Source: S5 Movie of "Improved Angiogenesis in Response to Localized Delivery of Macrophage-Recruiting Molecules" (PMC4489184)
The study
The authors implant small polyethylene glycol diacrylate hydrogel discs that release growth factors into a pocket cut in the cornea of living mice. New vessels can grow from the limbus (the corneal edge) toward the gel. They use fluorescent reporter mice and intravital microscopy to examine which cells respond to different factors and how these cells behave.

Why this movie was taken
It is part of the live imaging of macrophages and blood vessels together. It was filmed at the angiogenic front of an anaesthetised Csf1r-EGFP; Flk1-myr::mCherry mouse, 4 days after implanting a gel releasing PDGFBB and FGF2. Green is Csf1r-EGFP, marking phagocytes, which the authors call macrophages. Magenta is Flk1-myr::mCherry, marking endothelial cell membranes, so it outlines vessels, sprouts and their filopodia. Single panel, confocal time-lapse, one frame every 60 s for 2 h 11 min; clock in h:mm:ss. Scale bar 20 µm.

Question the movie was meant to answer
How do macrophages and endothelial sprouts at the angiogenic front behave over about two hours, and what contact, if any, occurs between them?

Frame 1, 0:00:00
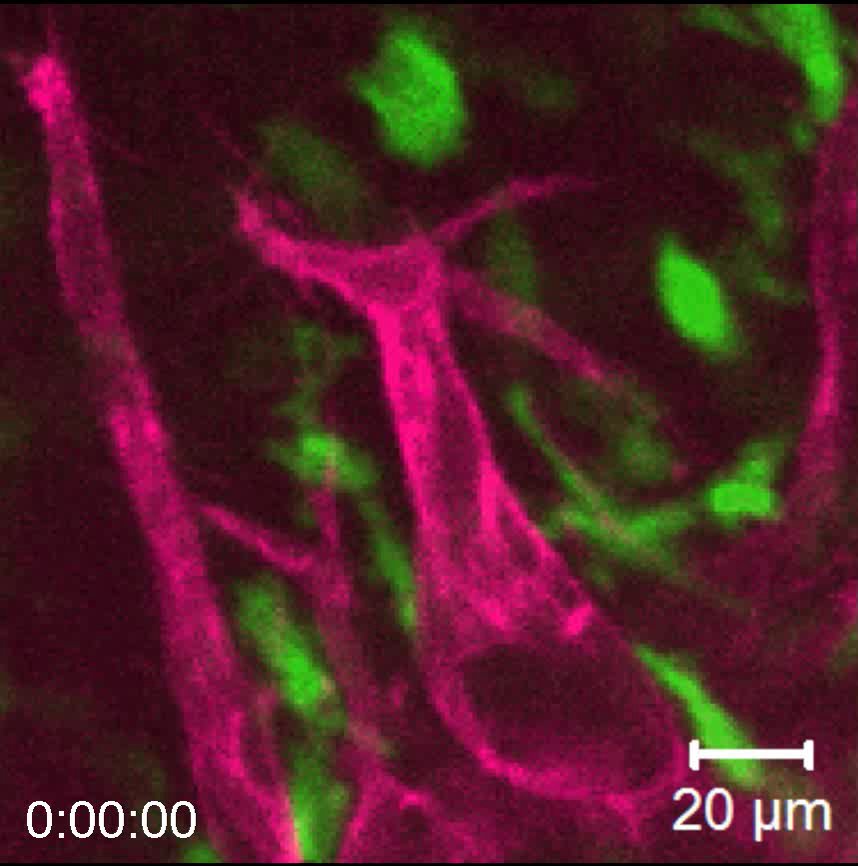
The cornea normally has no vessels, so every endothelial tube here has probably grown in from the limbus during the four days since the gel began releasing PDGFBB and FGF2. In angiogenesis generally, a tip cell probes the matrix with filopodia while the stalk behind it elongates and opens a lumen. Macrophages can supply growth factors, remodel matrix or touch sprouts and help them join. The film asks which of these cells move, and whether they meet.

Flk1-myr::mCherry outlines a sprout front that is already active. The central sprout splits at its tip into several tapering processes, which suggests it is exploring more than one direction. Its broad base encloses a dark space bounded by membrane, probably a lumen. A neighbouring sprout runs roughly parallel to it and sends a thin side branch toward a slender endothelial process between the two. Faint filopodia already cross the gaps: one runs from the neighbouring sprout toward the fork's left process, and thin threads continue beyond the slender process and beyond the central sprout's lower side process.

Csf1r-EGFP macrophages occupy the tissue between and ahead of the sprouts. Some are compact, while others are stretched or branched, as migrating or matrix-probing cells often are. One sits where the slender process thins into its thread, and others lie along the sprout walls. These are candidate contacts, but overlap in one still image could also come from cells at different depths.

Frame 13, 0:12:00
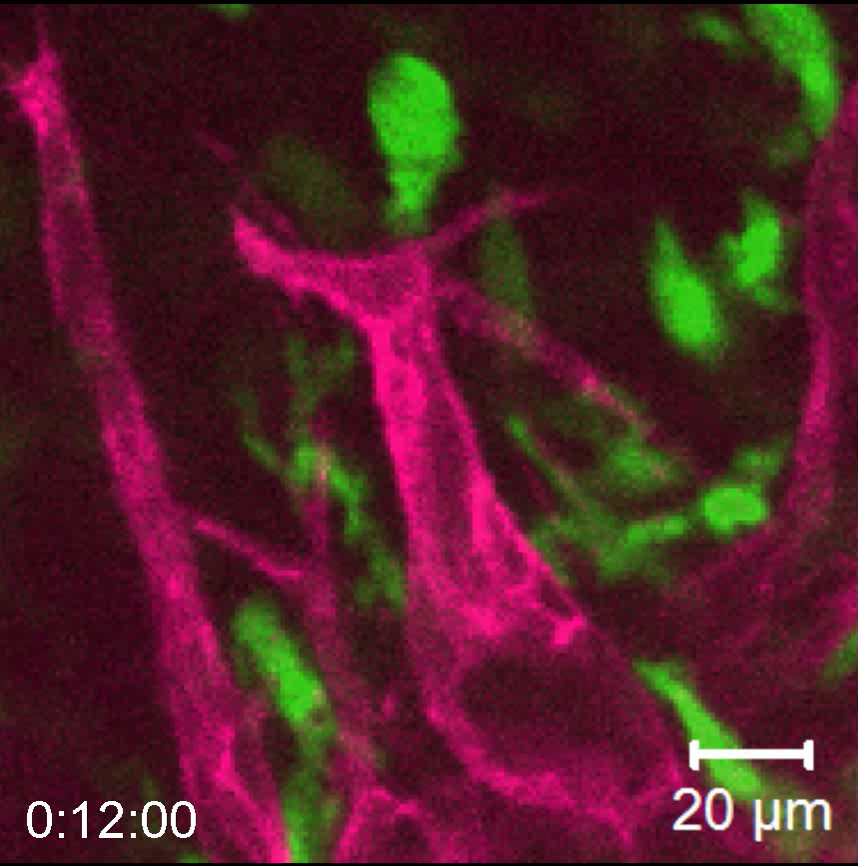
Over these twelve minutes the macrophages remodel faster than the endothelium. The Csf1r-EGFP cell just ahead of the central sprout begins compact, then polarises: from about four minutes it pushes out a blunt, tapering protrusion that closes most of the gap to the sprout's forked tip, a little over 10 µm away. Its body stays mostly behind, so this is mainly protrusion, probably actin-driven. Guidance by a sprout-derived cue is possible, but one cell cannot show that. Whether the membranes touch is unresolved.

Near the right-hand vessel, another macrophage becomes bright and ragged, having moved or extended into the focal plane. The branched one at the slender endothelial process rearranges its arms yet stays there, making chance overlap somewhat less likely.

The sprouts keep their stalks, forks and presumed lumen, with no clear net advance, but their finest processes reach far. Beyond the bright part of the central sprout's lower side process, a faint Flk1 thread passes among macrophage arms and can be followed to about 50 µm from the process's base by 0:12, close to a rounded macrophage end beside the right-hand vessel. Part of it was present at the start, so growth cannot be separated from a focus change. Long filopodia also run below the side process, along an arm of the branched macrophage there.

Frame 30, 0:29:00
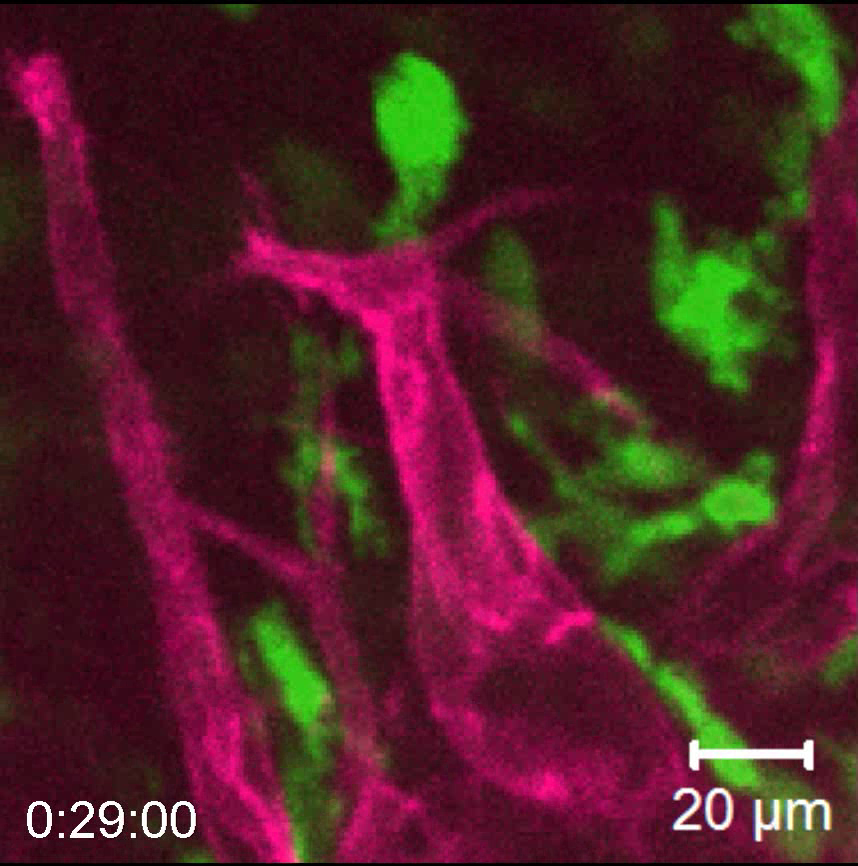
The macrophages keep changing shape and exploring while the main stalks hold their ground. Near the right-hand vessel, two Csf1r-EGFP cells that began apart, one compact and one ragged, meet at about 20 minutes. By 29 minutes they form a single lobed mass with new protrusions. This is probably close macrophage-macrophage contact or overlap; fusion cannot be inferred, and they could be parts of one cell joined out of plane.

Contacts with endothelium look more persistent. The macrophage ahead of the central sprout keeps its process at the fork for the whole interval, and its end broadens as if spreading there. From about 20 minutes, a spindle-shaped macrophage beside the sprout's base extends a thin process roughly 8 µm along the sprout's edge to the bright Flk1 membrane there. The branched macrophage withdraws some arms but stays on its slender endothelial process.

The endothelium rearranges only its finer parts. From about 16-19 minutes a thin Flk1 filament spans the gap of roughly 9 µm between the slender process and the central sprout's wall, as a filopodium joining two neighbours would. Meanwhile the filopodia below the lower side process fade, and the fork's left process shortens by about 3 µm. The stalks do not clearly advance, so the macrophage contacts have no visible effect on stalk growth so far.

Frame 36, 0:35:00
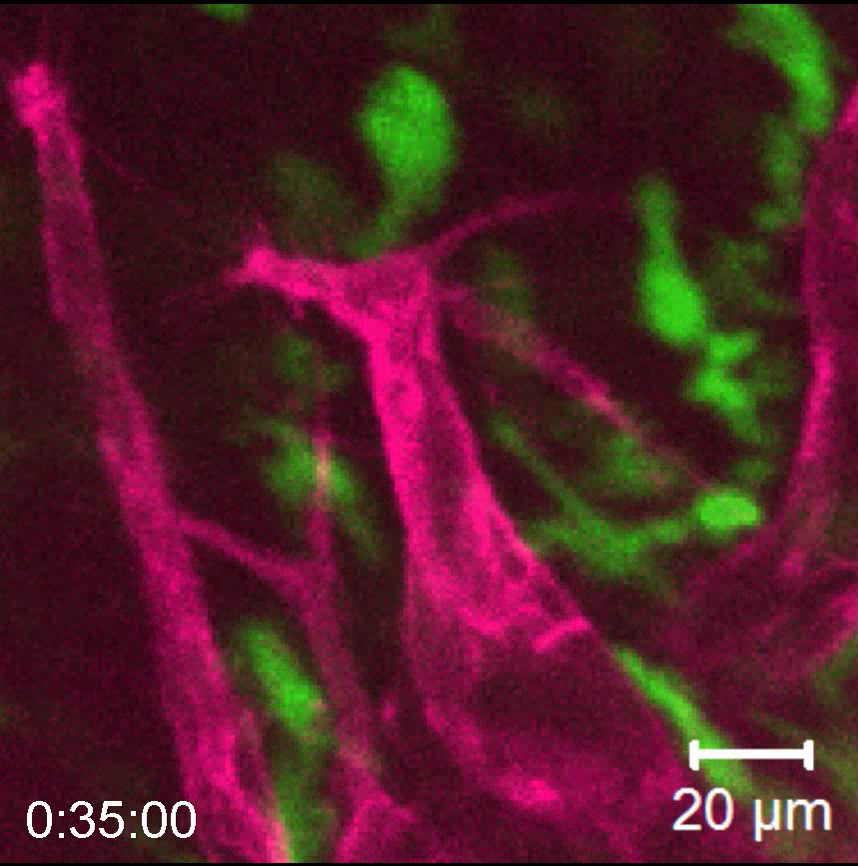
The endothelium already spans much of the gap to a macrophage, and that link now becomes clearer. The thread beyond the central sprout's lower side process, faint until now, sharpens from about 32 minutes. By 35 minutes it can be followed some 15-20 µm past the bright part, to the rounded end of a branched Csf1r-EGFP cell that has barely moved and lies against the right-hand vessel. Because the thread was traceable before, it has probably strengthened or come into focus rather than grown this whole distance in a few minutes; several macrophages dim together in the last frame, as a focus shift would cause. A filopodium touching that cell is plausible.

Near the right-hand vessel, the lobed macrophage mass draws out into an elongated upper body and a ragged lower part, joined by a narrow neck. This favours transient contact, or one cell stretching, over stable merging.

The macrophage at the fork and the spindle-shaped one at the sprout base keep their apparent contacts. The filament between the slender process and the central sprout's wall also persists, while the last filopodia below the side process are no longer seen. The stalks still do not advance.

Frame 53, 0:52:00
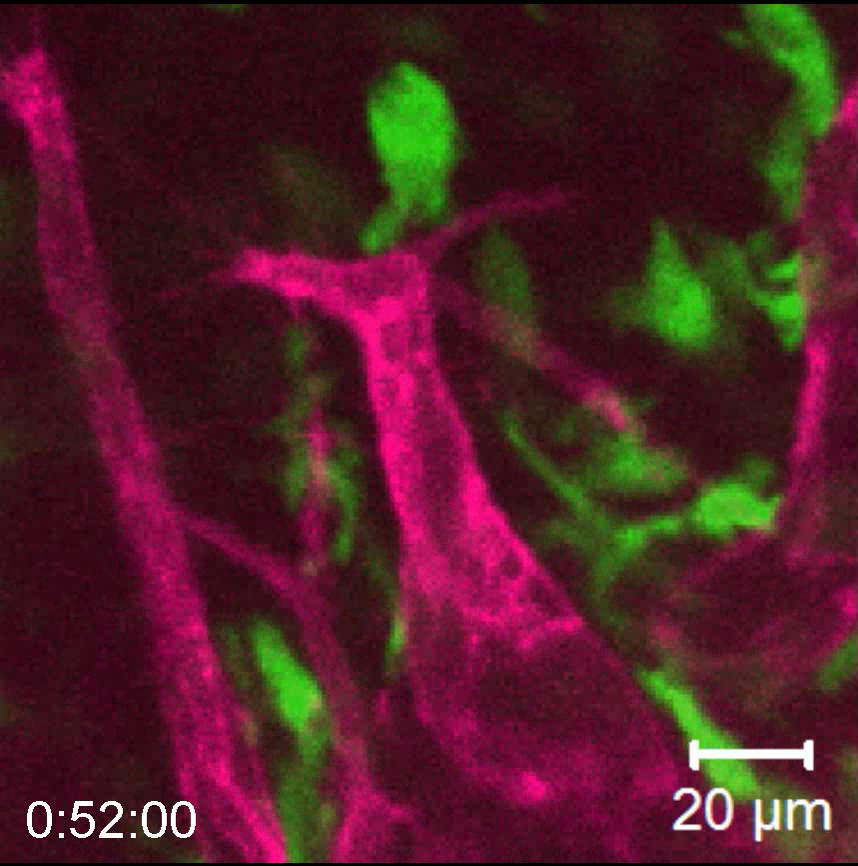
The macrophages now make and break contacts within minutes, while the endothelium remodels slowly along fixed tracks. Near the right-hand vessel, the lobed Csf1r-EGFP mass has come apart by 38 minutes, supporting two cells in transient contact. The ragged one stretches along the vessel toward the rounded end of the branched macrophage, seems to reach it at about 37-44 minutes, then withdraws its lower end by 46. By 52 minutes it is gathered against the vessel wall with several short arms, as if adhering to or probing it.

The Flk1 thread now appears to run past or beneath the rounded macrophage end and to meet the right-hand vessel's wall by 0:52. Sprout, macrophage and vessel therefore coincide at one place, a candidate site for joining, although depth is unresolved. Behind the thread, the thick part of the side process advances about 4 µm along it. A thin process turning into a thicker branch along its own leading filament is the likely reading, though a slow focus change could add to it.

The macrophage at the fork splits its process into two feet. The one on the slender endothelial process again sends a thin arm to the central sprout's wall, and that process's thick part also lengthens by a few micrometres. The stalks themselves show no clear advance.

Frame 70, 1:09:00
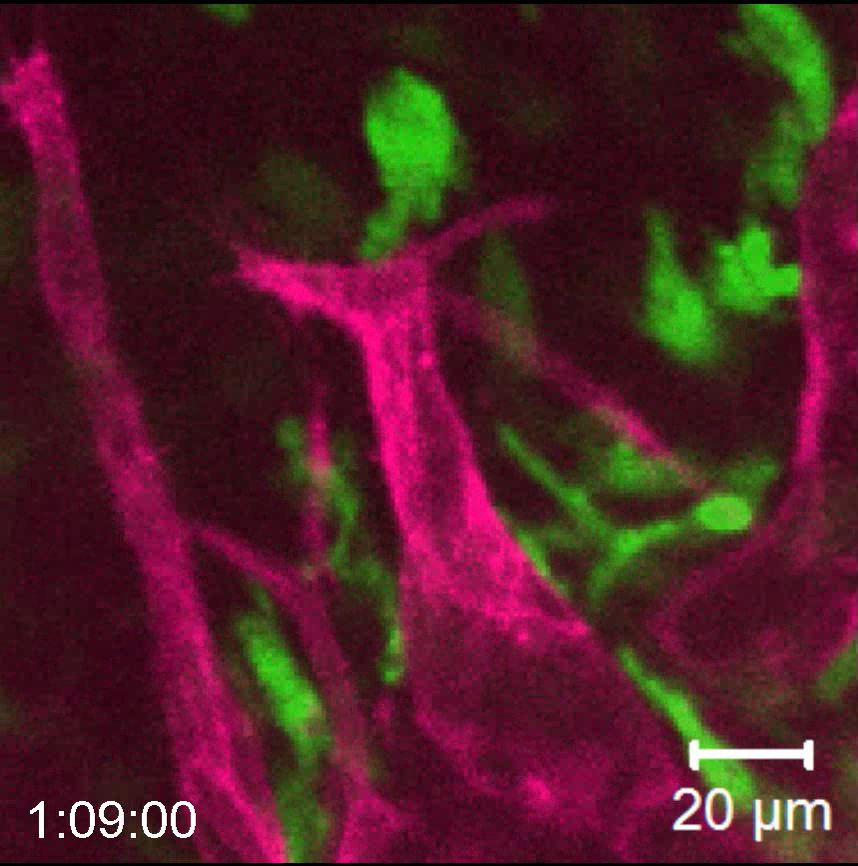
The macrophages are redistributing their contacts, letting go on one side while holding on another. The ragged cell at the right-hand vessel keeps its short arms on the wall until about 1:00. By 1:06 it has gathered into a bright, lobed body that bulges away from the vessel, with one foot still against it. Its neighbour stretches out a narrow process, but the two do not clearly rejoin.

The central sprout's side process is growing stouter toward the right-hand vessel. Its thick part advances about 5 µm in 17 minutes, along the thread that still runs to the rounded end of the branched macrophage. That end shrinks and pulls back from the vessel wall, so the macrophage's hold on the vessel is not needed for the process to lengthen over these minutes. Another arm from this region lies against the central sprout's wall from about 1:00.

Other endothelial links are lost. The filament between the slender process and the central sprout parts at about 1:05-1:07, leaving a short spike on the sprout's wall, and the filopodium between the neighbouring sprout and the fork is no longer seen. The macrophage on the slender process withdraws its upper arms by roughly 15 µm over the same interval while keeping its lower arm along the sprout; whether the two are related is unknown. At the fork its macrophage's foot stays in place, and the stalks still do not advance.

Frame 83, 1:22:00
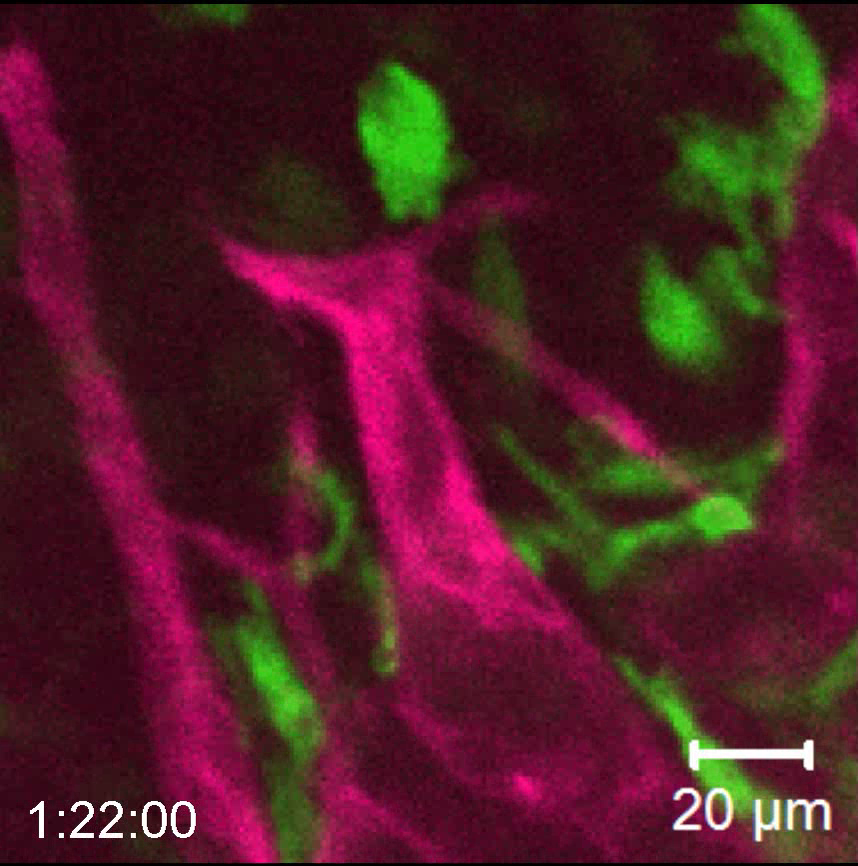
The macrophages are giving up some endothelial contacts and narrowing others to small points. At the fork, the macrophage that had kept its foot on the sprout for about an hour thins it by 1:16, then retracts it. By 1:22 its blunt end sits a few micrometres clear, and the fork's body stays in place, so this contact was long-lived but reversible and not needed to hold it there over these minutes.

On the slender endothelial process, the macrophage draws in its outer lobe and becomes a curved arm, apparently anchored near the bright tip and at the junction with the side branch. Holding two endothelial points might help stabilise that junction, but this is a guess.

At the right-hand vessel, the lobed macrophage spreads into a lacy cell reaching toward the elongated macrophage above, keeping a thin arm at the wall. The branched macrophage keeps its rounded end on the Flk1 thread and again stretches an arm to the vessel. The thread itself brightens and thickens between the side process and that macrophage, while the thick part creeps forward about 3 µm, as if a filopodial link is being converted into a cellular branch. Contact with the macrophage coincides with this growth but does not show that it causes it. The stalks still do not advance.

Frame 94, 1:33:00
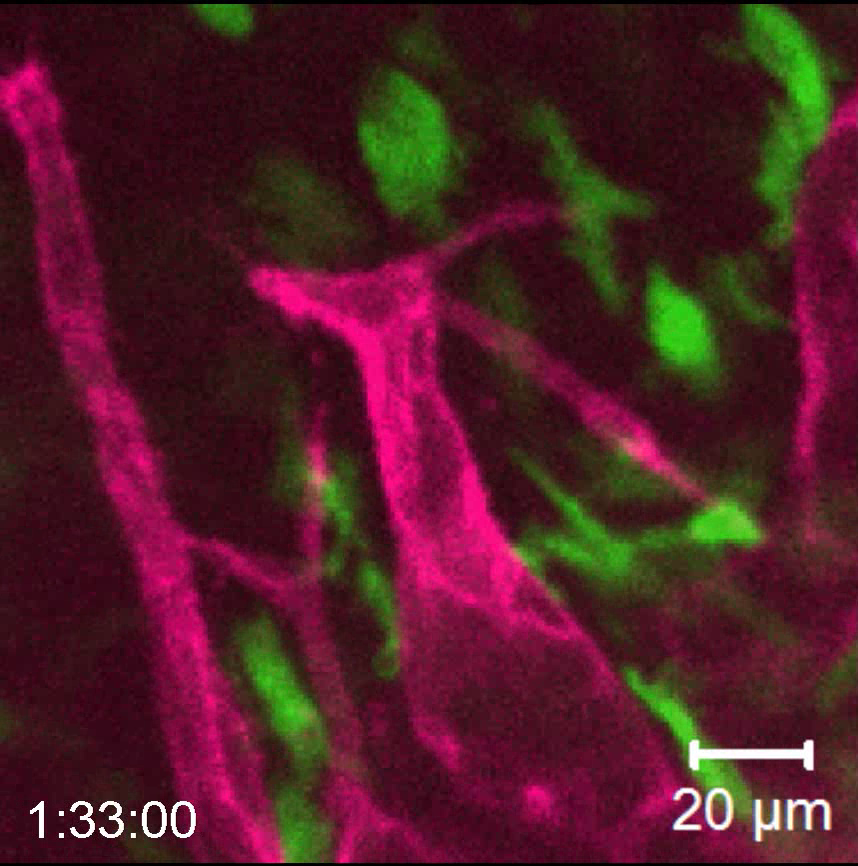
A macrophage now leaves one vessel and reaches another sprout, so these cells can move between endothelial partners as well as rearrange arms. The lacy Csf1r-EGFP cell lets go of the right-hand vessel, and its body travels roughly 20 µm toward the central sprout in 11 minutes, about 2 µm/min. A leading arm reaches the tip of the fork's right process at about 1:28; by 1:33 the star-shaped body lies at that tip. On the way, the compact macrophage below extends a process that briefly seems to touch it, then withdraws by 1:31. The right process's tip barely moves, so the macrophage does the approaching. Attraction by a tip-derived cue is possible, but random patrol would look similar.

The side process pushes on at the same time. Its thick part advances some 4 µm in 11 minutes, about 0.4 µm/min, and now ends a few micrometres short of the rounded macrophage, which keeps its place on the thread but has withdrawn its own arm from the right-hand vessel.

The opposite is happening at the slender process: the thin filament that joined it to the fork is breaking into beads, as retracting or fragmenting membrane would, while its thick part holds. The curved macrophage thins near the side-branch junction, which persists. Some endothelial links are therefore being reinforced while others fail.

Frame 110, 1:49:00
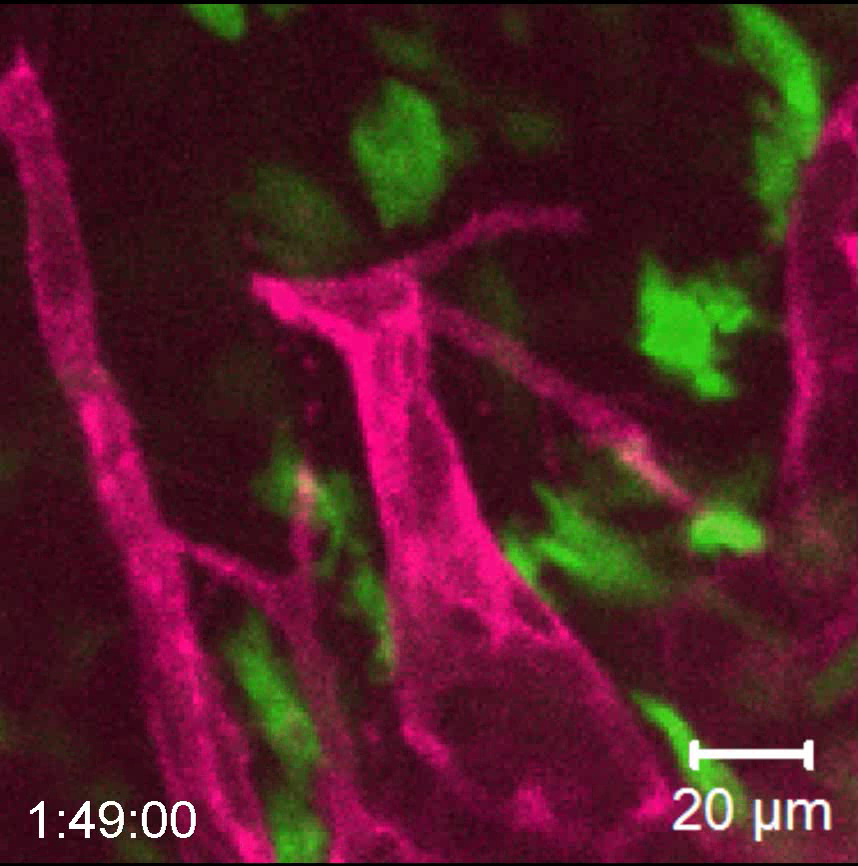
The macrophage that reached the fork's right process treats that tip as a brief stop. After roughly ten minutes of apparent contact, the star-shaped Csf1r-EGFP cell stretches toward the compact macrophage, lets go of the tip by 1:41 and draws its body alongside, some 20 µm away. By 1:44 the pair form one bright, lobed mass, which then pushes blunt arms toward the right-hand vessel. Adhesion or attraction between macrophages is possible, but the earlier pair separated, so this need not be fusion. The freed endothelial tip does not collapse, so the macrophage is not needed to hold it out.

The slender process begins to retract, losing about 5 µm of its thick part, and only beads remain of its filament to the fork. Its macrophage is still at its tip, so macrophage contact alone does not keep a process extended. At the fork, the filopodia of the left process have disappeared by 1:49, as expected when a tip stops exploring.

The side process behaves differently. Its thick part now abuts the rounded macrophage on the thread, and it sends out new filopodia: a short one above and, from about 1:43, one below that is some 20 µm long by 1:49. Beside the central sprout, a macrophage shortens its long thin process around 1:38-1:41 and broadens, keeping a foot at the wall. Its link to the rounded macrophage fades, so these may be separate cells. The stalks still do not advance.

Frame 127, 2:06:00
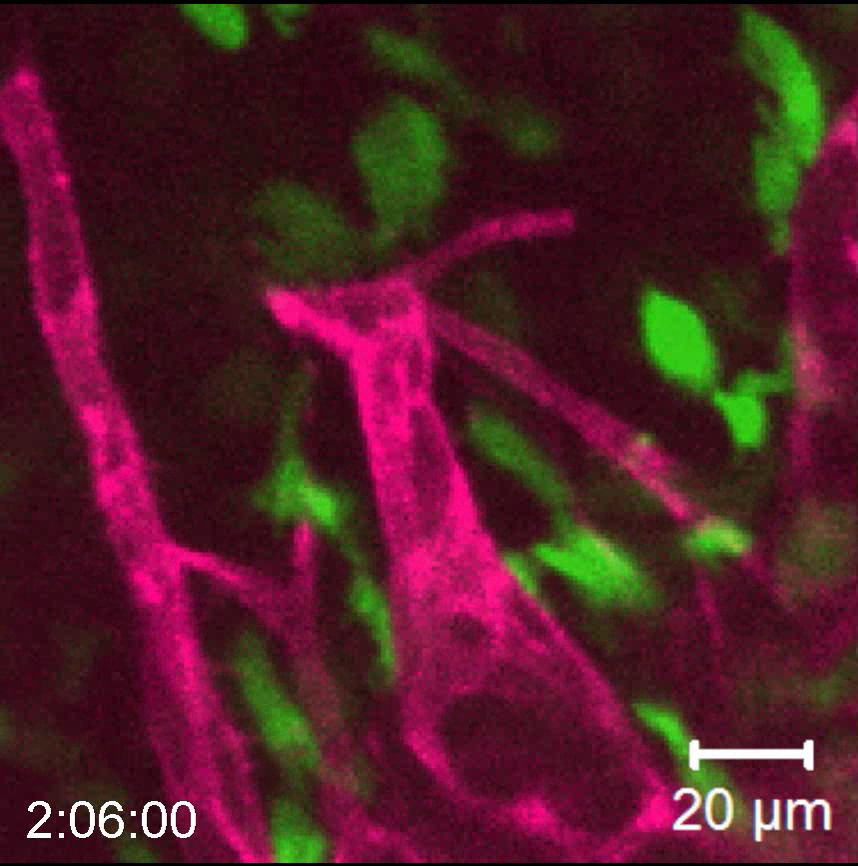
The macrophage pair comes apart again, which favours transient adhesion over fusion, although one cell stretching would look similar. The lobed Csf1r-EGFP mass elongates from 1:52 and narrows to a neck by 2:00. By 2:06 a smooth oval body is joined by little more than a thin strand to a smaller branched part, whose arm reaches the right-hand vessel wall.

The slender process now withdraws quickly, losing another 7 µm or so in 17 minutes, about 0.4 µm/min, so that its tip slips out from under its macrophage. That cell stays where it was and raises a thin arm along the line of the lost filament toward the fork. Following or clearing endothelial remnants is possible, but no uptake is seen. The fork's left process also keeps shortening and ends bluntly.

The side process extends its territory instead. Its thick part gains about 2-3 µm against the macrophage, its lower filopodium lengthens toward 30 µm, and a second, brighter filopodium grows to about 20 µm beside that macrophage. Their gradual lengthening makes a sudden focus change an unlikely cause. The macrophage beside the central sprout keeps its foot on the wall and, from about 1:58, sends a blunt process roughly 20 µm into the gap close to the first filopodium. Whether either cell follows the other is unclear. The stalks still do not advance.

